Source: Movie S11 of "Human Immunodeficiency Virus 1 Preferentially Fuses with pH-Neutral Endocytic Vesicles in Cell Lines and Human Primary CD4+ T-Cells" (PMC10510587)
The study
The authors label HIV-1 pseudoviruses with three fluorescent markers and track single particles in living cells to find out where they fuse.

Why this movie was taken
It follows single pseudoviruses carrying the CCR5-tropic JRFL envelope (JRFLpp) on CEM.NKR-CCR5.Luc cells, a human CD4+ T-cell line expressing CCR5. No drug treatment is mentioned. Red: iCherry, a viral content marker released into the cytoplasm on fusion. Green: ecliptic pHluorin-ICAM-1 on the virus surface, quenched at low pH. Blue: DiD, a lipid dye in the viral membrane, which is diluted away in the plasma membrane but stays punctate in a small vesicle. Overlap of all three looks white. Virus was bound in the cold, then warmed to 37 °C. Single panel; confocal maximum projections of 8–12 planes, one stack every 18–35 s (exact interval not given). Printed clock 0 to 20 min; scale bar 2 µm. An arrow marks a particle in the first frame.

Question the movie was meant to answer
Do the three signals of a particle change over time, which ones, and when?

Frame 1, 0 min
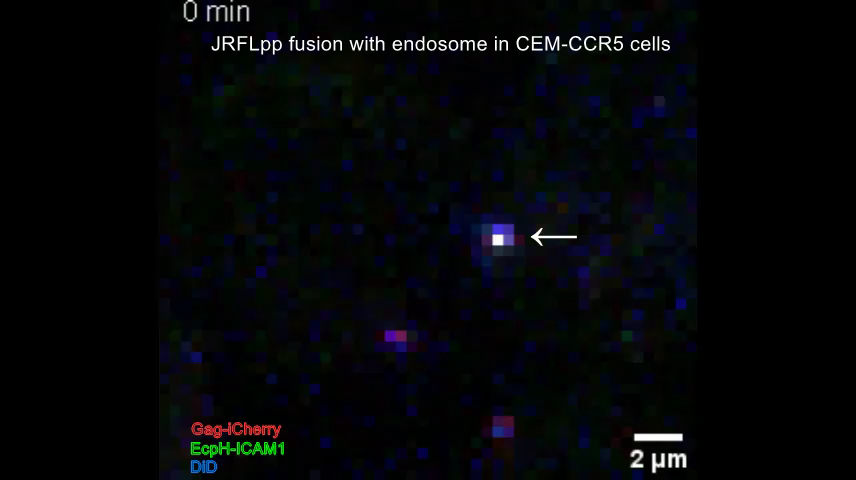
The system is a single HIV-1 pseudovirus meeting a CD4+ T cell. From other work, the JRFL envelope's gp120 binds CD4 and then CCR5, which lets gp41 refold and pull the viral and cell membranes together. This fusion does not need acid, so it could in principle occur at the plasma membrane or inside an endosome after uptake. The three markers separate these routes. A fusion pore should release iCherry into the cytoplasm at either site. DiD should dilute away in the plasma membrane but stay punctate in a small endosome; with JRFL envelopes on this same cell line, DiD loss with content retained was read as surface hemifusion (PMC3297528). pHluorin-ICAM-1 mainly reports pH: it is nearly fully quenched by about pH 6.3 (PMC4749635), and as a membrane-anchored protein it may stay punctate even after fusion at the surface, as it does in this paper's movie of plasma-membrane fusion in primary T cells. DiD, more than pHluorin, therefore tells the two sites apart.

At this moment, the arrowed virus appears intact: iCherry, pHluorin and DiD all overlap in one compact spot, so it still holds its content and its surface faces near-neutral pH. It could be on the cell surface or in a vesicle not yet acidified; the cell itself is unlabelled, so its boundary cannot settle this. Two neighbouring particles carry iCherry and DiD but little pHluorin. Straight after binding in the cold they have probably incorporated little ICAM-1, though an acidic compartment cannot be excluded. The printed title names endosomal fusion, but nothing here shows fusion yet.

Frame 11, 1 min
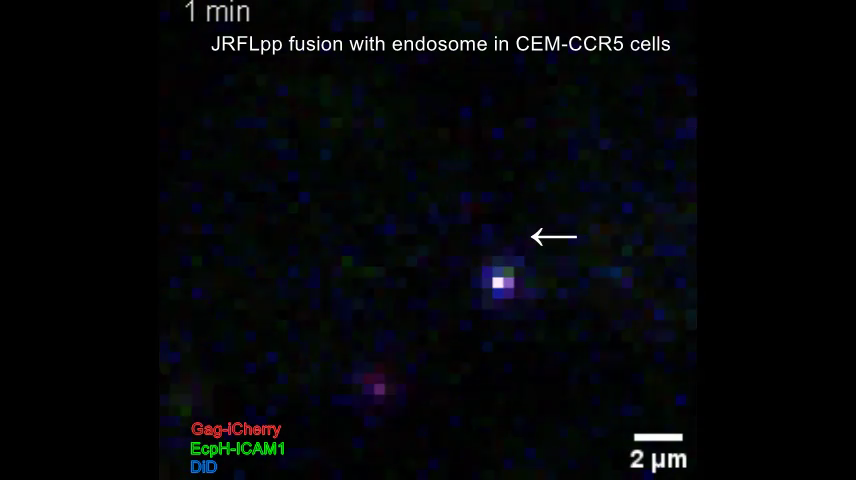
The arrowed virus is still intact and unfused after about a minute. iCherry, pHluorin-ICAM-1 and DiD remain together in one compact spot. All three dim briefly partway through and then recover, so this is probably a focus or sampling fluctuation, since released content or diluted lipid would not return to the particle. The persisting pHluorin signal means the viral surface has not been strongly acidified. That fits either a virus still at the plasma membrane or one in a young endosome.

The virus moves about 2 µm, and the neighbouring particle travels a similar distance in roughly the same direction. This shared motion suggests the cell or sample shifted, with smaller independent movements on top, so it is not good evidence for uptake or motor-driven transport. The third particle is no longer visible. It lay near the edge in the direction of drift and may have left the imaged volume, so its loss cannot be read as fusion.

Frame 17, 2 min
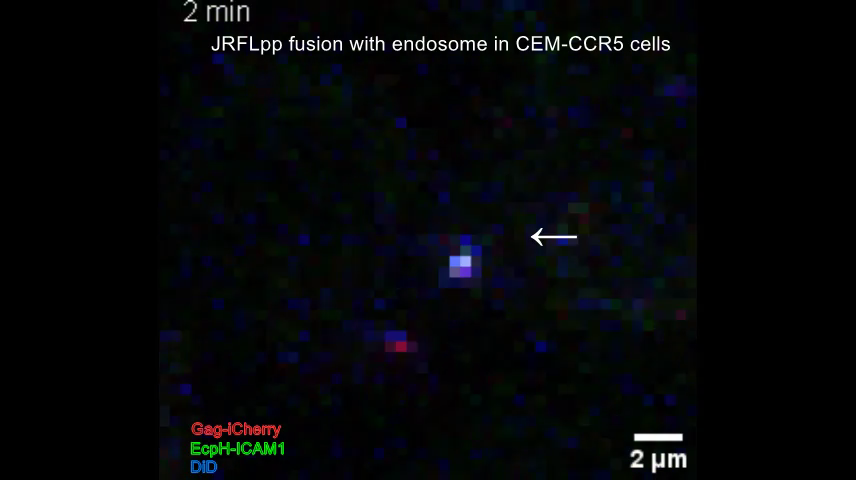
The arrowed virus still holds its content and has not fused. In the newest stack iCherry and pHluorin-ICAM-1 both look weaker at its brightest point and DiD leads, but the signals are spread over a slightly wider area. Summed over the whole spot, iCherry and pHluorin are each within a few percent of the stack before. A fusion pore should empty the particle of iCherry while leaving pHluorin, so this is how a small particle is sampled after moving, not the start of content release. Compact DiD argues against dilution into the plasma membrane, and the steady pHluorin against acidification.

The two viruses now move independently: their projected separation shrinks from about 7 to 4 µm, which uniform drift cannot explain. Cell deformation or rotation, diffusion on the surface, or transport in vesicles could all do this, so the motion does not yet show uptake.

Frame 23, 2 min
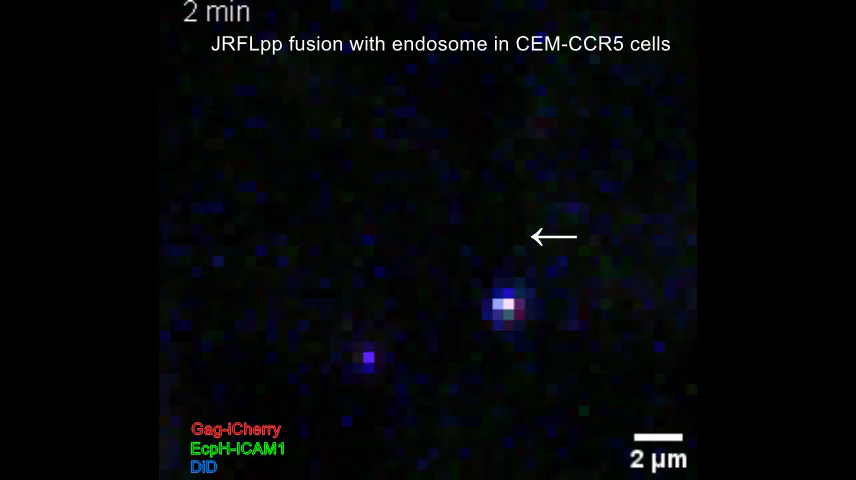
The arrowed virus has not fused. Its iCherry stays at the particle in both new stacks, alongside strong pHluorin-ICAM-1 and punctate DiD, and is if anything slightly brighter. The viral membrane is still undiluted, and its surface still faces a near-neutral environment: the plasma membrane or a vesicle not strongly acidified.

The neighbour swings from mainly iCherry to mainly DiD over the same stacks. That could be content loss, but its signal is so small and fluctuates so much that this cannot be said.

The two viruses now move apart, from about 4 to 6 µm, mostly because the arrowed virus shifts about 2 µm in the last step. Shared drift cannot explain this. Vesicle transport could, but so could surface movement or cell deformation, and one displacement per stack cannot separate them.

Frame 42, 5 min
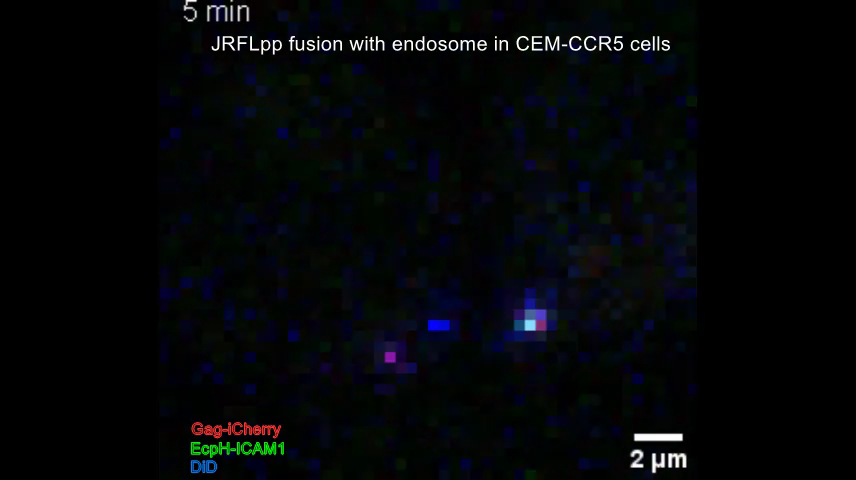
The arrowed virus remains intact and unfused at 5 min. DiD and pHluorin-ICAM-1 stay concentrated in the same spot, so its membrane has not been diluted into the plasma membrane and its surface is not strongly acidified. Its iCherry varies between stacks but keeps returning. In the newest stack it lies about one pixel to the side of the brightest membrane signal, probably because the particle moved between channels, so I do not read this as content release.

The virus ends only about 1 µm from where it started, with no sustained run. That could be a surface-bound particle or one in a near-neutral vesicle.

The neighbour is again iCherry-rich, so its earlier swing toward DiD was not content loss; its pHluorin stays low. Brief DiD-only spots also appear away from both viruses. They may be free dye aggregates or dye-labelled vesicles, and they are not lipid lost by the arrowed virus, which keeps its own DiD.

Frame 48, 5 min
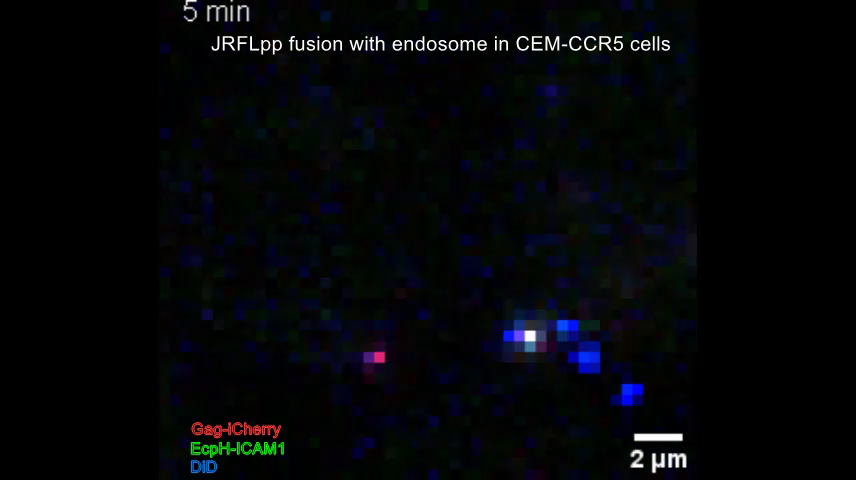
The arrowed virus still holds its content and has not fused. In the newest stack, iCherry, pHluorin-ICAM-1 and DiD again peak together, which supports reading the earlier one-pixel iCherry offset as motion between channels. The virus shifts only about 0.5 µm, so it is still either at the cell surface or in a near-neutral vesicle.

What is new is DiD without detectable iCherry close to the virus: first one spot about 1 µm away, then three strung out over roughly 1.5 to 5 µm. Lipid diluting into the plasma membrane should spread and fade rather than form compact spots, and the virus keeps its own bright DiD, so this is not evidence of fusion. The row may be one fast DiD-labelled vesicle or aggregate caught at successive focal planes and merged by the projection, or several separate ones. The nearer spots may carry a little pHluorin, so content-free viral particles are also possible.

The neighbour remains iCherry-rich with low pHluorin.

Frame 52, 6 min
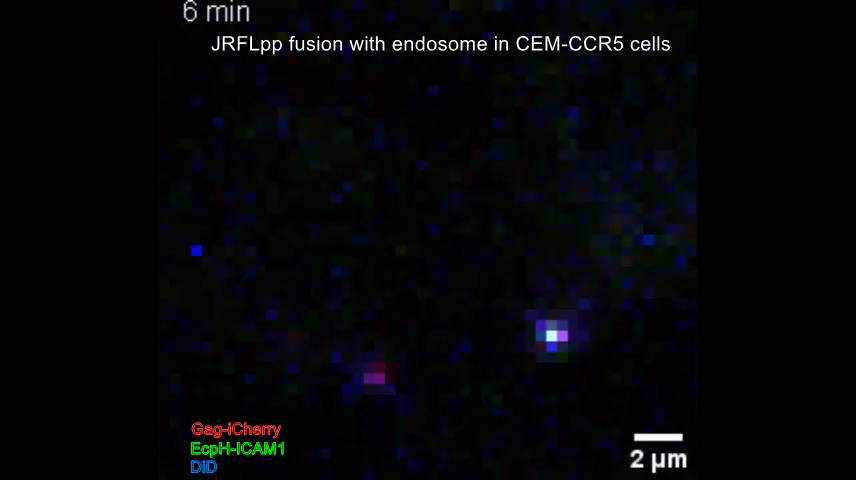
The arrowed virus is still unfused at 6 min, with iCherry, pHluorin-ICAM-1 and DiD all held in one compact spot. Its brightest pixel is slightly poorer in iCherry, but the pixel beside it is iCherry-rich. The content has therefore probably not left, and the offset again fits motion between channels. Strong pHluorin means the viral surface still faces near-neutral pH, at the plasma membrane or in a vesicle not yet strongly acidified.

The row of DiD-only spots beside the virus has vanished within a single stack. Losing all three together favours one fast DiD-labelled vesicle or aggregate passing through over three separate content-free viruses, although a group could have left the imaged volume together. The virus keeps its DiD, so this is not its lipid diluting.

The virus shifts about 1 µm and the neighbour slightly less, in different directions, so drift alone cannot explain it. The neighbour's iCherry is dimmer, within its earlier fluctuations.

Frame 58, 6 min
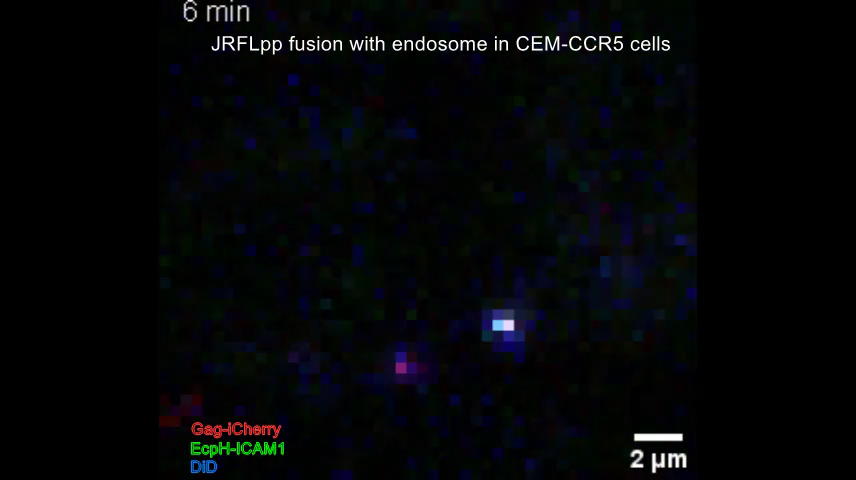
The arrowed virus remains unfused while the clock still reads 6 min, with its content and membrane together. In the middle stack pHluorin-ICAM-1 looks weaker at the iCherry-rich peak and the three markers are staggered by less than a micrometre, but all three overlap strongly again in the next stack. The virus was moving, so displacement between channels probably explains this better than acidification. A brief pH dip cannot be fully excluded, but there is no lasting loss of iCherry or dilution of DiD.

The virus is more mobile here, making two steps of a little over 1 µm, while the neighbour moves mostly the opposite way. Their projected separation falls from about 8 to 4.5 µm. Vesicle transport could do this, but so could surface movement or cell rotation, and the earlier approach was followed by separation.

A faint iCherry-rich patch now appears at the field's edge, far from the virus. It may be another particle or cellular autofluorescence; the virus keeps its own iCherry, so this is not its released content.

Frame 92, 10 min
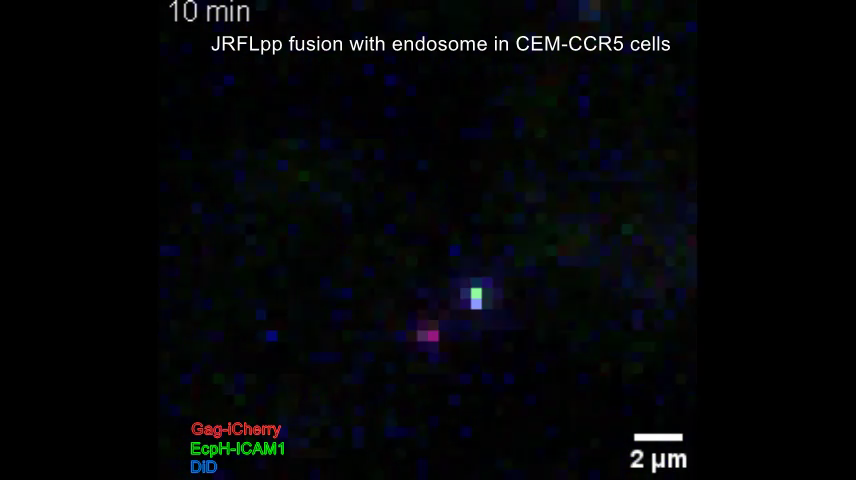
The arrowed virus still shows no completed fusion at 10 min. Around 8 min its iCherry lies mostly to one side of a peak rich in pHluorin-ICAM-1 and DiD, but it overlaps both membrane markers again over the next two stacks. Motion between channels explains that better than a pore, since released content would not return. In the newest stack iCherry is weaker again, and the peak is dominated by pHluorin with DiD beside it. One stack is within the earlier fluctuations, so only sustained iCherry loss would indicate fusion. Bright pHluorin argues against lasting acidification, and compact DiD against dilution into the plasma membrane.

The two viruses draw closer, from about 4.5 to 2.5 µm, and stay distinct. They could be carried in vesicles or on a deforming cell surface. The neighbour swings between iCherry-rich and DiD-rich, then recovers iCherry.

The edge iCherry patch is gone, and another appears briefly elsewhere at 9 min. Such short-lived patches are probably passing particles or autofluorescent vesicles, not released viral content.

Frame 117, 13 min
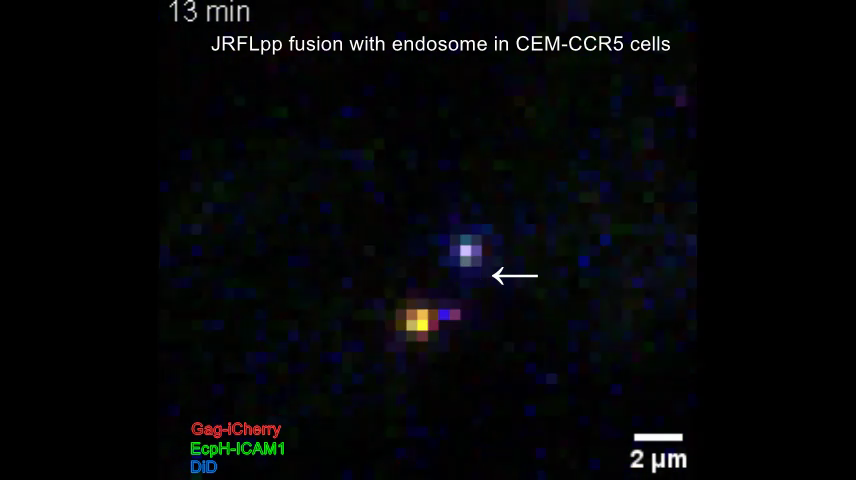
The arrowed virus has still not visibly completed fusion at 13 min. The weaker iCherry at 10 min was another fluctuation: the content signal returns within a stack, dips again in a DiD-dominated stack around 11 min, then recovers beside or over the membrane markers. In the newest stack, iCherry, pHluorin-ICAM-1 and DiD overlap again, so neither lasting content release nor strong acidification has occurred. The arrow's return at 12 min shows the authors' interest, but is not itself evidence of a pore.

The two viruses stay about 1.5 to 3 µm apart. In the last step the arrowed virus moves over 1 µm while the neighbour barely moves, so its motion is independent, though vesicle transport remains unproven.

A bright spot rich in iCherry and pHluorin, with little DiD, abruptly joins the neighbour, which probably persists as the adjacent iCherry and DiD pixels. It may be a poorly DiD-labelled virus arriving from outside the imaged volume, or an autofluorescent body; the neighbour suddenly gaining content is unlikely.

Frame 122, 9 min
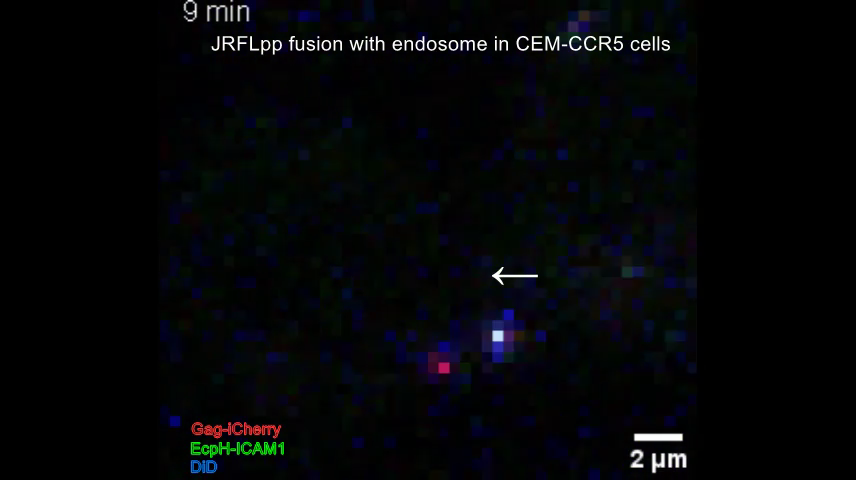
The arrowed virus remains unfused at 14 min, the latest time seen so far. DiD and pHluorin-ICAM-1 stay concentrated at its peak, so its lipid is undiluted and its surface not strongly acidified, while iCherry lies beside them, within the earlier between-channel offsets. The virus moves only about 0.5 µm.

The dim neighbour, carrying iCherry and DiD, now lies between the arrowed virus and the bright iCherry- and pHluorin-rich body, roughly 2 µm from each. This separation supports the earlier reading that the bright body is a distinct particle rather than a neighbour that gained content. Its persistence makes noise unlikely, but it could still be a poorly DiD-labelled virus or an autofluorescent body.

The clock then returns to 9 min, so the movie is replaying an earlier stage. The bright body's absence and the viruses' new positions are therefore not later events, and this frame's overlapping markers in the arrowed virus reaffirm only that it was unfused then.

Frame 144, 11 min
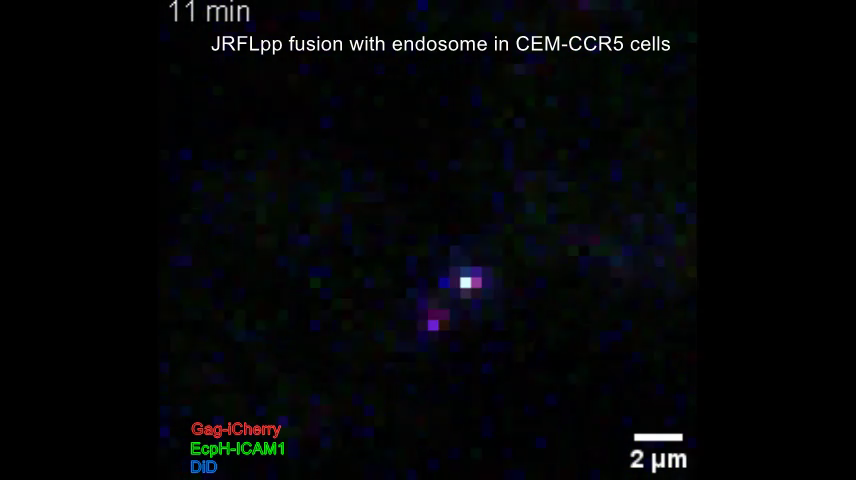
The arrowed virus still has not fused. This stretch, clock 9 to 11 min, falls within the replay, so it re-examines an earlier stage and adds no later one. After an overlapping start, the iCherry and DiD peaks sit a pixel apart. Near the end of 10 min pHluorin-ICAM-1 and DiD dominate while iCherry is weak, but by 11 min iCherry is back over and beside the membrane markers. This again fits motion between channels better than a pore. Compact DiD and bright pHluorin show that the viral lipid is undiluted and no lasting acidification has occurred.

The virus moves about 2.5 µm overall, in steps of roughly 0.5 to 1.5 µm. The neighbour lags at first, then moves partly with it, ending about 2 µm away. The shared part is probably cell or sample movement; the remainder could be vesicle transport or surface motion. The neighbour, still low in pHluorin, fluctuates between iCherry- and DiD-rich without lasting content loss.

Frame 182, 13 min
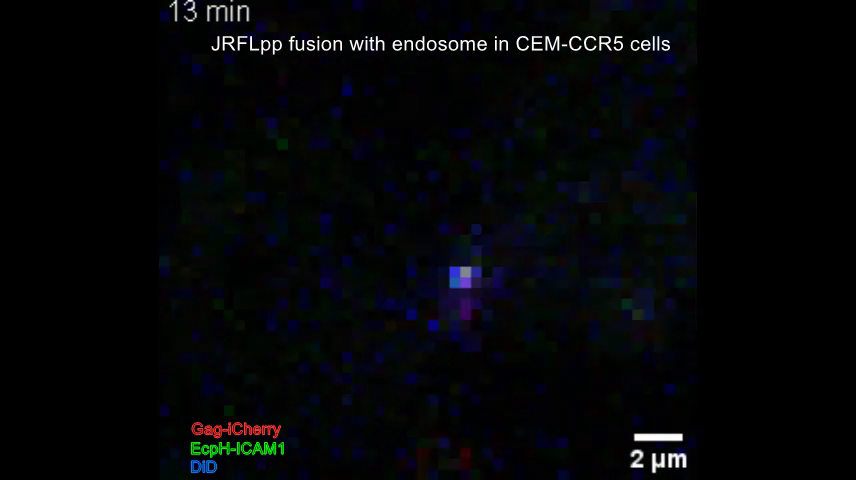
The arrowed virus remains unfused in the replay from clock 11 to 13 min. This pass again shows a DiD- and pHluorin-ICAM-1-dominated stack late in 11 min, but iCherry is back at the peak in the next stack and all three overlap strongly at 12 min, so that dip was not content release. pHluorin then leads at the peak with iCherry just to the side, probably motion between channels, and shows no acidification.

Over the two 13 min stacks iCherry and pHluorin fall together by about a fifth, while total DiD holds and its spot is less sharp. The neighbour also weakens. A pore in a near-neutral vesicle should remove nearly all iCherry and spare pHluorin, so a proportional fall in both favours defocus or motion; DiD is displayed close to its ceiling and would show this less. Acidification would quench pHluorin but not iCherry, so it does not fit either. Later stacks must confirm recovery.

The viruses separate to about 3 µm, then close to a little over 1 µm, still distinct. Vesicle transport or surface movement could do this. The bright body has not yet arrived, placing this stack before its earlier appearance.

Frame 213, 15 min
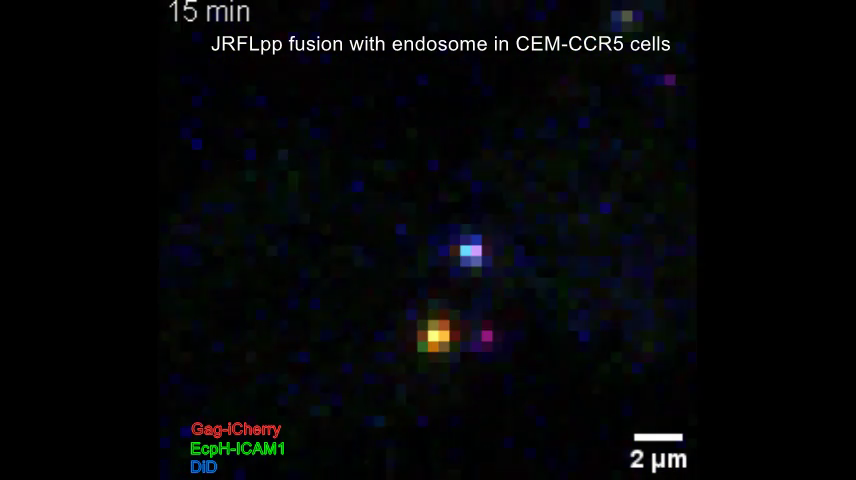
The arrowed virus is still unfused at 15 min, now beyond the first pass. The dim stacks at 13 min were defocus or motion: iCherry and pHluorin-ICAM-1 both recover in the next stack, over DiD that stayed compact. The neighbour brightens and the iCherry- and pHluorin-rich body appears in that same stack, so probably the cell or focal plane shifted, bringing the body into the imaged volume. This weakens any idea that the body formed or fused there.

The arrowed virus keeps all three markers into 14 min, turns DiD-dominated for one stack, then regains bright pHluorin with iCherry just beside it. That rules out lasting content loss or acidification so far.

The virus closes on the bright body to about 2 µm, then moves about 1.5 µm away in one step. The body and the dim neighbour shift together by about half that, in roughly the opposite direction. Vesicle transport or local surface movement could explain this; the location remains unresolved.

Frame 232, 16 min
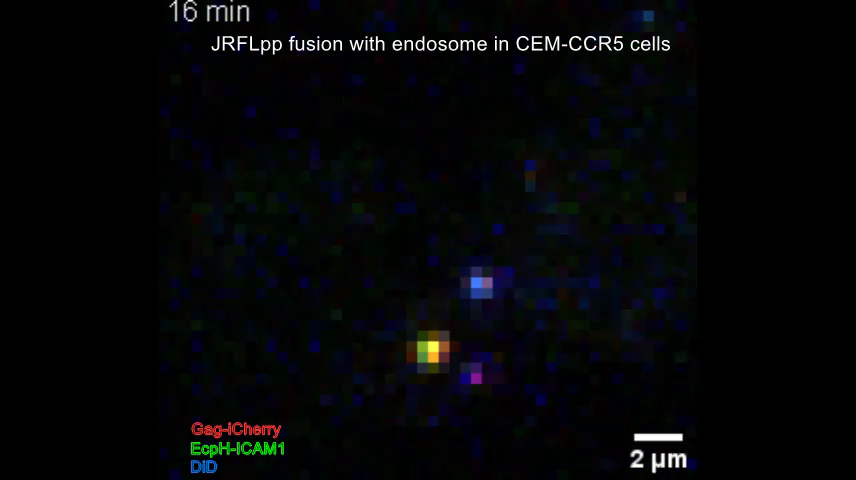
The arrowed virus still holds content and a near-neutral surface at 16 min, though both signals have slipped. After a bright stack at the start of 15 min, iCherry and pHluorin-ICAM-1 drop by roughly a quarter, and in the 16 min stack both are lower again by about a sixth, while compact DiD holds. iCherry is then at its weakest so far, but well over half of its level two stacks after the clock reached 15 min remains. Because pHluorin and iCherry fall together, focus or sampling explains this better than a pore, which should strip iCherry and spare pHluorin. Acidification should quench pHluorin almost completely within about a minute (PMC4749635), far more than is seen here. Punctate DiD argues against dilution into the plasma membrane.

The virus closes on the iCherry- and pHluorin-rich body from about 4 to 2 µm, then separates to about 3.5 µm. The body keeps its own markers and the dim neighbour stays distinct, so nothing merged. In the last step those two shift together, opposite to the virus, which suggests locally different movement; vesicle transport and surface deformation both remain possible.

